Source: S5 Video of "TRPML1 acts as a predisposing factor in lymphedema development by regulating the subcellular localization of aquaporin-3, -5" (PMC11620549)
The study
The authors use cultured human lymphatic endothelial cells (HLECs) and a mouse tail lymphedema model to ask whether the lysosomal calcium channel TRPML1 affects aquaporin-3 and -5, water permeability and lymphedema.

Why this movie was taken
It is one of five matching movies (untreated control, TRPML1 agonist ML-SA1, TRPML1 inhibitor ML-SI1, both together, and bafilomycin A1). This one is the bafilomycin A1 group (BafA1, a vacuolar H+-ATPase inhibitor, 0.1 µM for 30 min). HLECs at about 50% confluence were loaded with calcein-AM (green; a dye retained in live cells, used here as a readout of water movement across the membrane), washed, treated, and given a hypotonic stimulus almost simultaneously with the start of recording. Single panel, inverted fluorescence microscope, 400×. The methods state one image per second for 7.5 min, merged into a video of about 15 s; the exact real time of each frame is unsure. No clock or scale bar is visible in the frames supplied.

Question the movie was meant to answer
How does calcein fluorescence in BafA1-treated cells behave over time, and where in the cells, under hypotonic stimulation?

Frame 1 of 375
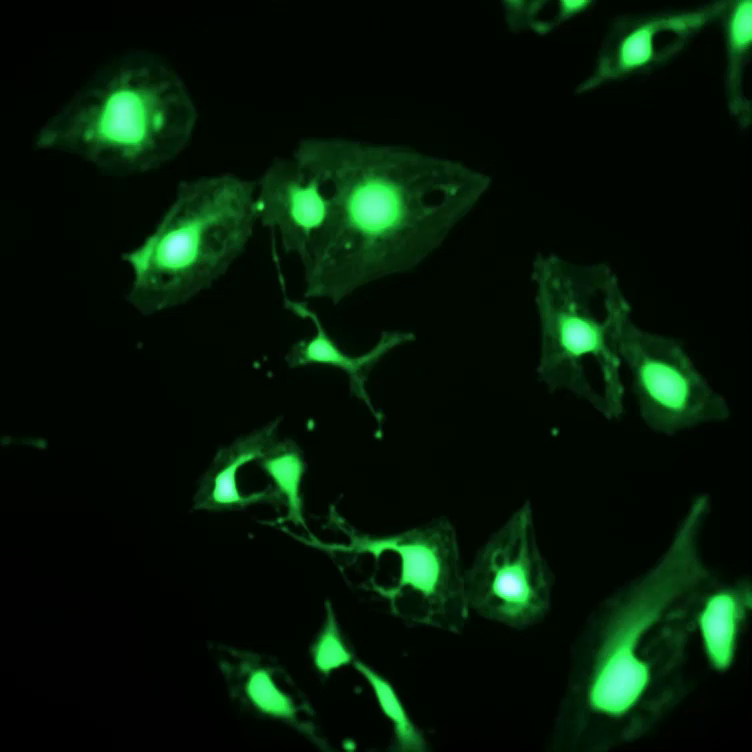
These lymphatic endothelial cells form the wall of lymphatic vessels, where water crosses their membranes partly through aquaporins such as AQP3 and AQP5. Their esterases have cut calcein-AM into a charged dye that intact membranes retain, so every cell that shines here had working enzymes and a largely sealed membrane. The hypotonic medium should draw water inward, swelling the cells and diluting the calcein. Dye leak, bleaching or changes in cell thickness could also alter the signal.

BafA1 blocks the proton pump that acidifies lysosomes and, in other cells, disturbs their calcium stores. The test is whether losing this lysosomal function changes water entry, which the study links to TRPML1.

At this earliest point, the cells are mostly attached and spread, some with thin processes reaching neighbours. Calcein fills the nucleus and the thick region around it, near saturation in several cells, while the thin lamellae are dim; this probably reflects cell depth and dye entering the nucleus more than local water flow. Several cells enclose dye-free spaces beside the nucleus, either vacuoles or gaps in a thin cell body. Since these exist already, they cannot simply be credited to the hypotonic shock, which has only just begun.

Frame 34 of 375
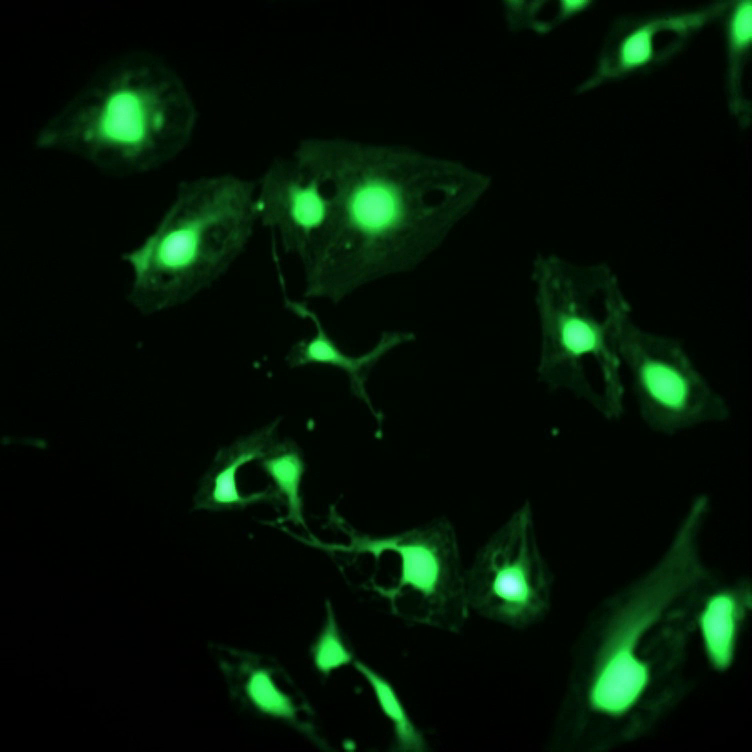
The cells have already lost about a quarter of their calcein signal but show no visible swelling. The fall begins within seconds of the first frame and is proportionally the same in the dimmest lamellae, in thicker cytoplasm and in the small branched cell. The brightest nuclear regions look unchanged only because they started beyond the detector's ceiling.

Inflowing water could dilute the dye, but the outlines, fine processes and dye-free spaces beside the nuclei keep their shape. That does not exclude water entry: attached cells can gain volume by thickening, which this view from below would miss. In a widefield image, dilution by thickening alone may also barely change the total light collected, because the same dye remains in the light path. Bleaching under repeated exposure is therefore a strong alternative, especially as small calcein-bearing fragments between the cells lose a similar fraction; slow dye export could add to it. No cell abruptly empties, so membranes have not ruptured, and an effect of BafA1 on water entry cannot be judged yet.

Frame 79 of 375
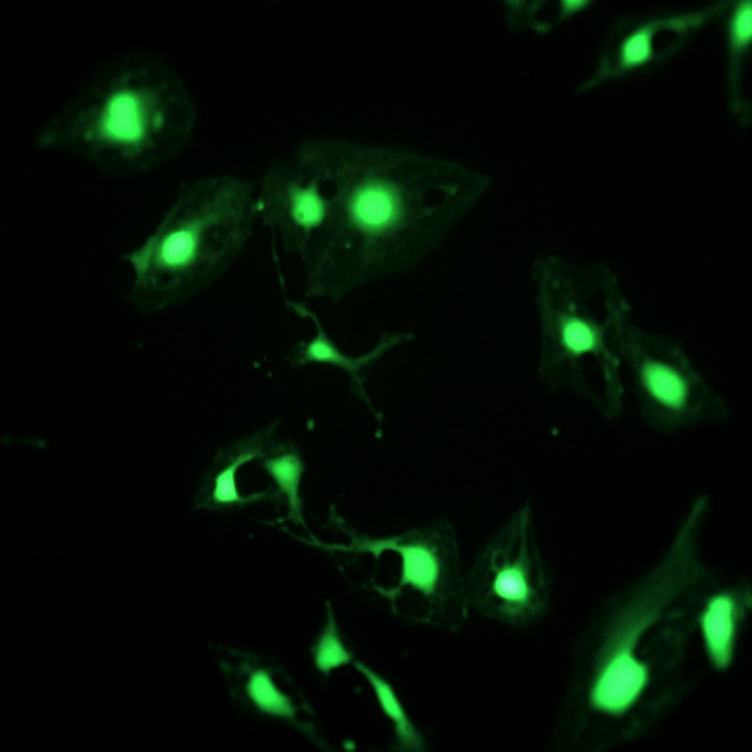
The cells keep losing calcein together, about another quarter of what remained, without visible swelling or rupture. Lamellae, thicker cytoplasm and the fragments between cells all fade by nearly the same fraction. Dye export should empty thin or small bodies faster, and a cell and a detached fragment need not swell alike, so this shared pace favours bleaching.

The lamellae also stay smooth. In the study's ML-SA1 movie, many round calcein-bright spots appear over and around the lamellae during about this same stretch; they could be blebs or other local swellings. Neither these BafA1-treated cells nor the untreated cells in their movie form such spots.

The small cell against the large spread one seems to change: its bright centre shows short points at its upper edge and a small dye-poor spot low on one side. Both are faintly present from the first frames and stand out as the near-saturation around them falls. The spot is therefore probably an existing compartment or fold that excludes cytosolic dye, although slight deepening is not excluded. Neither BafA1 nor water entry needs to be invoked for it.

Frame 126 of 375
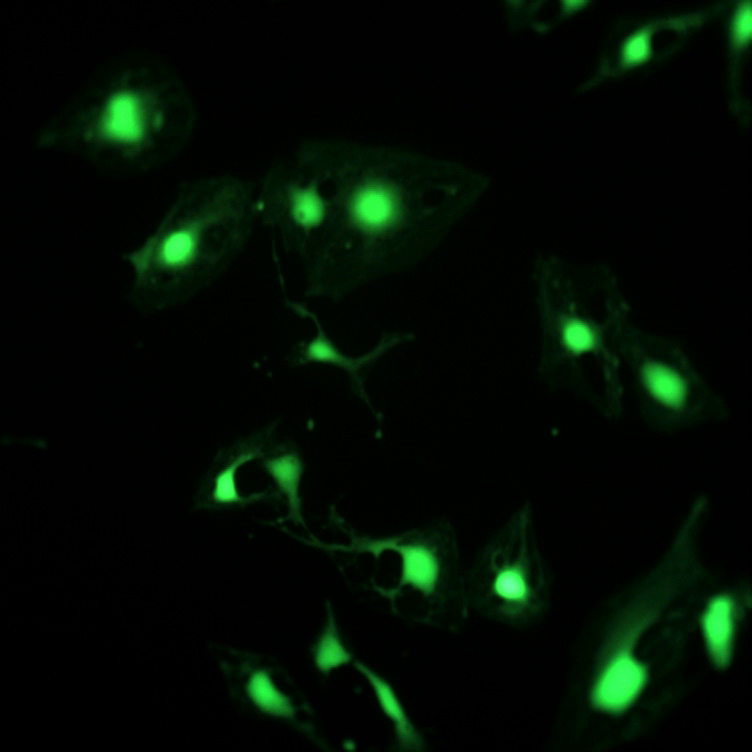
The cells keep dimming together, by about a fifth of what remained, with no sudden loss in any one of them, so their membranes still hold dye. The thick nuclear regions now fade visibly too, as the near-saturated cores in several cells shrink or soften and come below the detector's ceiling. Once they do, they decline like the rest of the cytoplasm, so the nucleus shows no separate behaviour.

If recording ran at roughly one image per second, about two minutes have passed, by which time many other cell types have swollen osmotically and may have begun to recover their volume. Here, the outlines, processes and dye-free spaces stay put and calcein shows no rebound. Water entry through vertical thickening remains possible, but bleaching or slow dye export would produce the same steady decline.

In the small cell against the large spread one, the dye-poor spot persists without clearly enlarging. This suggests a stable compartment or fold rather than a vacuole still swelling, while the points on that cell's thick centre soften as it dims.

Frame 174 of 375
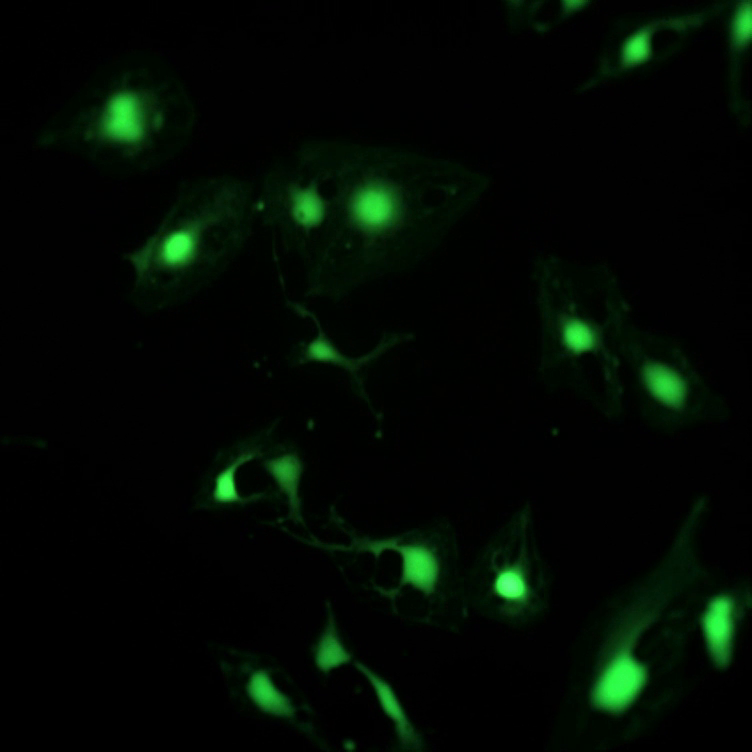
The cells still hold their calcein and shape while the slow, shared loss of signal continues, with no visible plateau, rebound or sudden leak. The brightest cells remain the brightest and the faint ones the faintest, so their differences probably still reflect dye loading and cell thickness rather than a new response in some cells. Water entry should slow as a cell nears osmotic balance, whereas bleaching or steady dye export can continue, so the persistent fading favours those two, though slow swelling upward is not excluded.

The dye-free spaces beside the nuclei neither grow nor collapse, and the small cell's spot stays the same size, so there is no sign of progressive vacuole swelling under BafA1. In the upper rounded cell, the thick centre now looks more clearly lobed as its glare falls. This is probably existing nuclear or cytoplasmic structure being unmasked, since its outer edge stays in place.

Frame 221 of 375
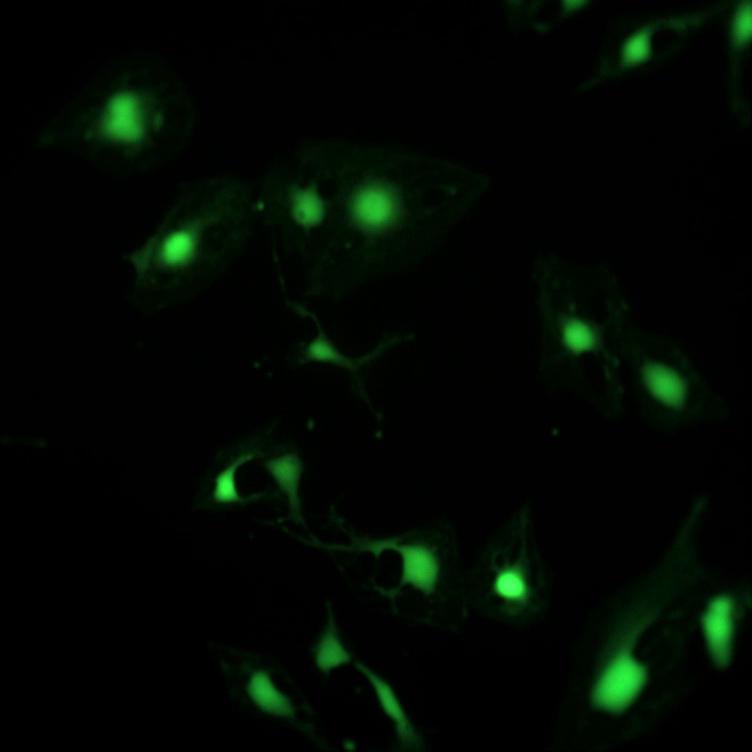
The cells continue the same shared loss of calcein, about a sixth of what remained, with no visible swelling, rupture or rebound. The compact cell with the brightest centre keeps its outline and the small loop beside its nucleus. Only the middle of its core is still at the detector's ceiling, about half the saturated area it began with, so this cell has been losing signal like its neighbours. The dye-free spaces and the small cell's spot also hold their size, so there is still no sign of vacuoles expanding under BafA1.

Calcein is small enough to diffuse through cytosol and nuclear pores, probably crossing one cell within seconds to tens of seconds. Over minutes, the nucleus and lamellae should therefore draw on one largely shared pool, which fits the equal fractional loss in thin and thick regions. Mixing cannot explain why detached fragments between the cells keep the same pace, since they are probably not connected to them. That points to a cause acting on the whole field, such as bleaching, more than to export; a small dilution underneath it cannot be separated here.

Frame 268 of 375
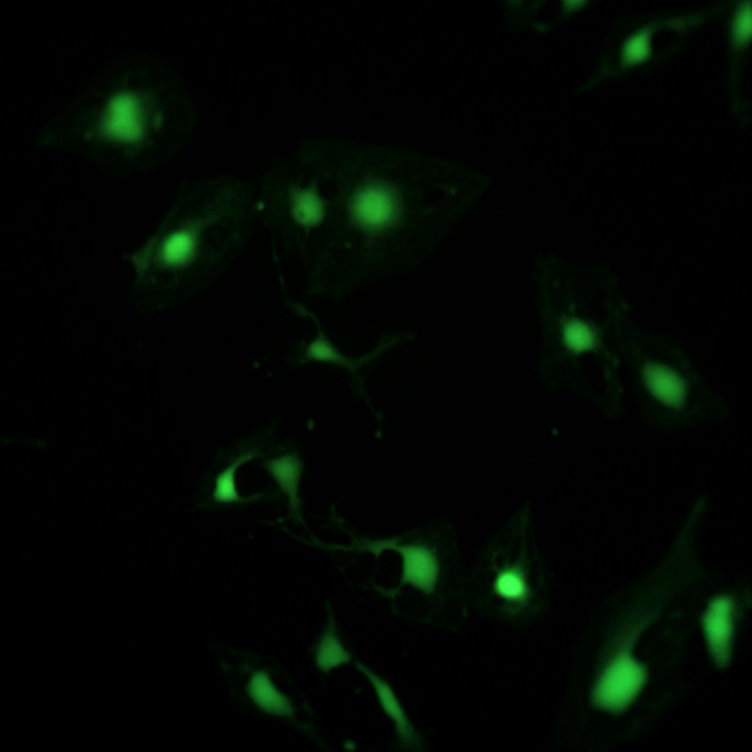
The cells keep losing calcein together, about 15% of what remained, with no swelling, leak or rebound. At roughly one image per second, more than four minutes have passed, yet outlines, branches and the contacts between neighbours stay fixed, and the area the cells cover has stayed within about 2% of its starting value. No lamella visibly spreads or retracts. By now the cells have about a quarter of their starting signal; dilution alone would need roughly a fourfold gain in volume, all of it upward, so it cannot be the main cause.

The dye-free spaces, the compact cell's loop and the small cell's spot also keep their size. This says little about BafA1. In other cells, vacuoles induced by strongly hypotonic medium mostly develop after swelling has subsided, over hours, and reports differ on whether BafA1 prevents them (PMC11599563). A recording of a few minutes may simply be too short, so the absence of growing vacuoles neither reveals a drug effect nor shows that little water entered. Bleaching remains the simplest explanation for the fading, perhaps with some dye export.

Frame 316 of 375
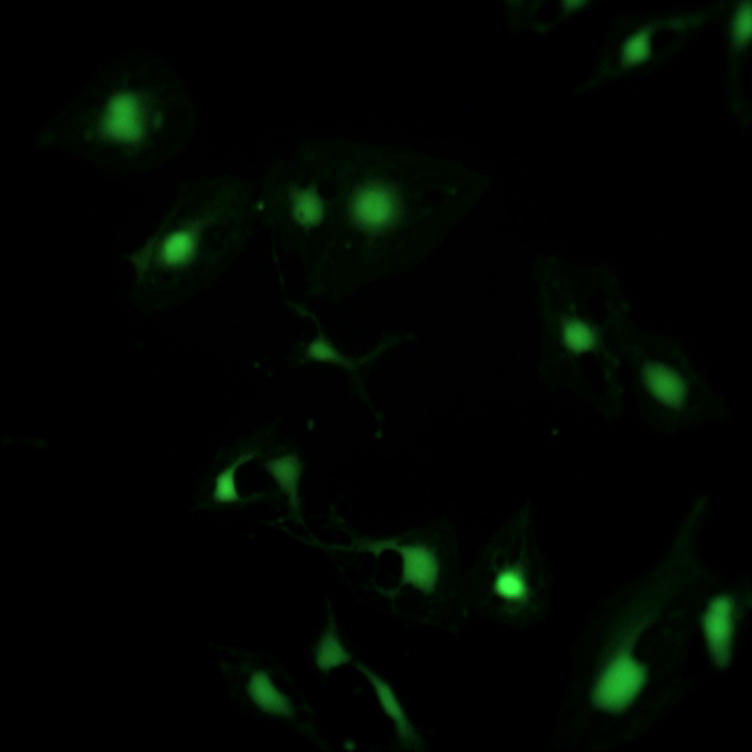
The cells keep their form, losing about another 13% of their remaining calcein together while outlines, contacts and dye-free spaces stay fixed. No cell suddenly loses its dye, so membranes remain sealed and there is no sign of acute lysis from BafA1 plus hypotonic stress. The compact cell's core continues to come off the detector's ceiling, and the branched cell's outer arms approach background at the same fractional rate as thicker regions.

The direction of the signal also matters. In astrocytes and kidney collecting duct cells, water entry brightens calcein within seconds, in the usual explanation because swelling dilutes the intracellular components that quench it (PMC10500071, PMC9861594). These cells showed no such rise, even in unsaturated lamellae from the first frame onward, although a response before recording began could have been missed. If that quenching operates here, fading cannot simply be read as water entry. The study's untreated cells also fade from the start without an initial rise and on almost the same time course. Bleaching is the simplest cause common to both movies, although equal illumination is not documented.

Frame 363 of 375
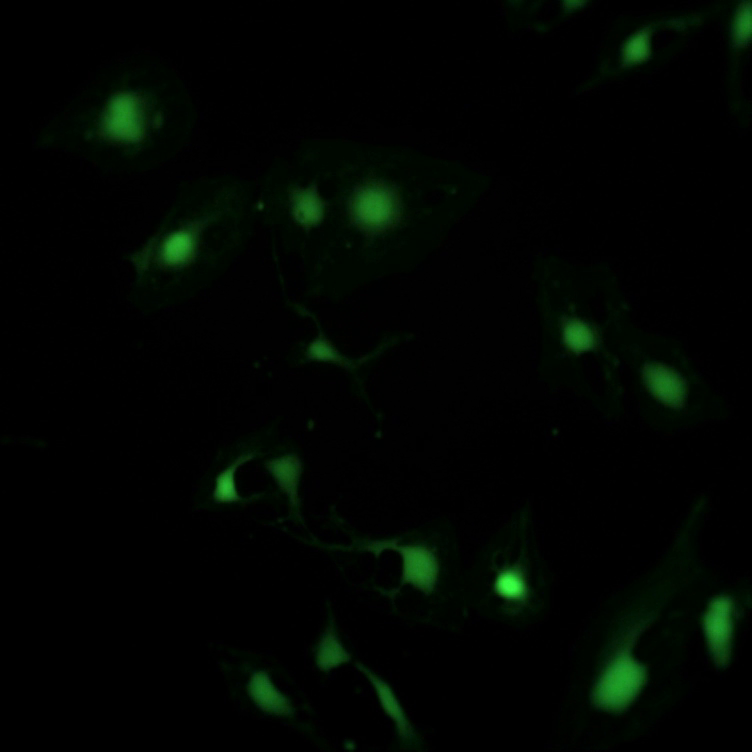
The cells stay sealed and attached while the shared loss of calcein slows, taking about a tenth of what remained. They now hold roughly a fifth of their starting signal. The compact cell's core grades from a bright centre to a dimmer rim within an unchanged outline, as most of it has come below the detector's ceiling; it remains the brightest cell, probably because it is thick or loaded more dye.

Calcein still fills the nucleus and surrounding cytoplasm, and no new bright puncta appear, unlike the many spots that ML-SA1-treated cells form within the first minute or so of their movie. Activating TRPML1 and removing lysosomal acidity therefore do not look alike in these cells. Calcein is dimmed in strongly acidic compartments, so dye trapped in lysosomes could brighten as BafA1 neutralises them. However, 30 minutes of treatment had probably completed that change before recording, so its absence says little about whether the drug worked.

Over the recording so far, the cells show a cell-wide fade without visible swelling or recovery. The movie alone cannot show whether BafA1 altered water entry.

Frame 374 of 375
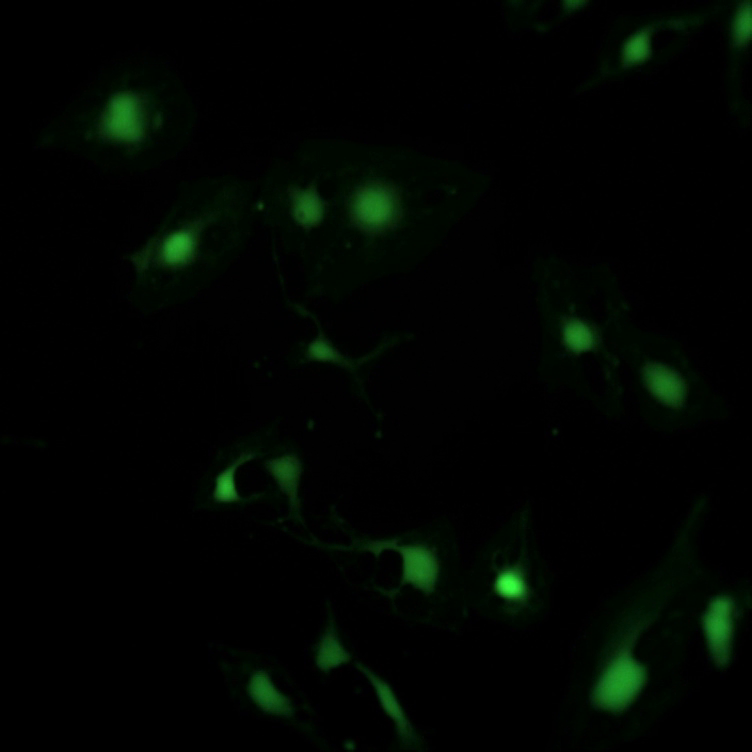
The cells did not visibly change over this last stretch, roughly ten seconds of real time. They stay sealed and attached, their dye-free spaces and contacts are unchanged, and the compact cell keeps its graded core. Calcein falls by only about 2%, still downward, so the fade has slowed but not stopped and there is no late rupture, swelling or recovery.

This quiet end says little about aquaporins. Water channels mainly set how fast a cell approaches osmotic balance, while the final volume depends on the medium's osmolarity, the cell's solutes and any ion release it uses to recover. In other cells, osmotic swelling is often largely complete within seconds to a few minutes. If BafA1 altered AQP3- or AQP5-mediated entry, the difference would therefore most likely lie in the earliest frames, when several cells were near saturation and no swelling could be seen. In kidney collecting duct cells, where calcein was read every half second, 30 minutes of BafA1 did not change the swelling rate whereas ML-SA1 sped it up (PMC9861594).

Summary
Hypotonic medium should draw water into these lymphatic endothelial cells, at a rate set partly by aquaporins. Calcein trapped in the cytosol and nucleus reports changes in volume only indirectly. BafA1 blocks the lysosomal proton pump, which may alter the lysosomal calcium signalling linked here to TRPML1.

Over 375 frames (about 6–7.5 min, timing unsure), the cells stay attached and dye-retaining, and lose about 80% of their calcein signal. A quarter is gone by frame 34, half by about frame 100, 70% by frame 221 and 80% by frame 363. The fade slows but does not stop. Outlines, contacts and dye-free spaces hold their shape, with no visible swelling, rupture or rebound.

Bleaching is the most likely main cause. Thin lamellae, thick cytoplasm and separate fragments between the cells fade by similar fractions; dilution alone would need about a fivefold volume gain, although the cells' footprint hardly changes; and untreated cells fade almost identically. A smaller water-driven change, or swelling upward, could be hidden beneath it.

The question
The movie partly answers the question. In BafA1-treated cells calcein falls smoothly and throughout the cell, fastest early and slowest late. Unsaturated regions of every thickness fall in parallel; thick nuclear regions look more resistant at first only because they exceed the detector's ceiling. No initial rise, bright puncta or sudden emptying appears.

The other movies give this context. Untreated cells fall to about 16–17% of their starting signal and BafA1-treated cells to about 19%, with nearly the same time course. ML-SA1-treated cells instead form many bright spots over and around their lamellae from about frame 34, which later fade. BafA1 therefore does not reproduce the ML-SA1 response here. In kidney collecting duct cells too, ML-SA1 sped swelling while BafA1 did not change it (PMC9861594).

This does not measure water permeability. That needs an isotonic bleaching control, known equal illumination and fast, unsaturated readings from before the shock.

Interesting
1. A dye-poor spot in the thick centre of one small cell becomes clear by frame 79 and persists. It is already faintly present in the first frames, so it is probably an existing endosome, vacuole or fold unmasked as saturation fell. Confidence is moderate, from one cell. Phase contrast, labelled dextran and LAMP1 imaging would identify it.

2. The brighter calcein-bearing fragments between cells keep about 18–24% of their signal, close to the 17–21% kept by whole cells; the fainter ones merely sink into background. Debris or vesicles would probably not export dye or swell as spread cells do, so a shared pace suggests bleaching. Confidence is moderate. Fading measured in isotonic medium would show whether they can serve as bleaching references.

3. A thin calcein-filled thread runs from the branched cell toward the small cell and lasts throughout, dimming with the cells. It could be a retraction fibre, a cell process or an open bridge sharing cytoplasm. Confidence is high for the thread, low for continuity. Photobleaching one cell and watching for dye transfer, with actin labelling, would distinguish these.

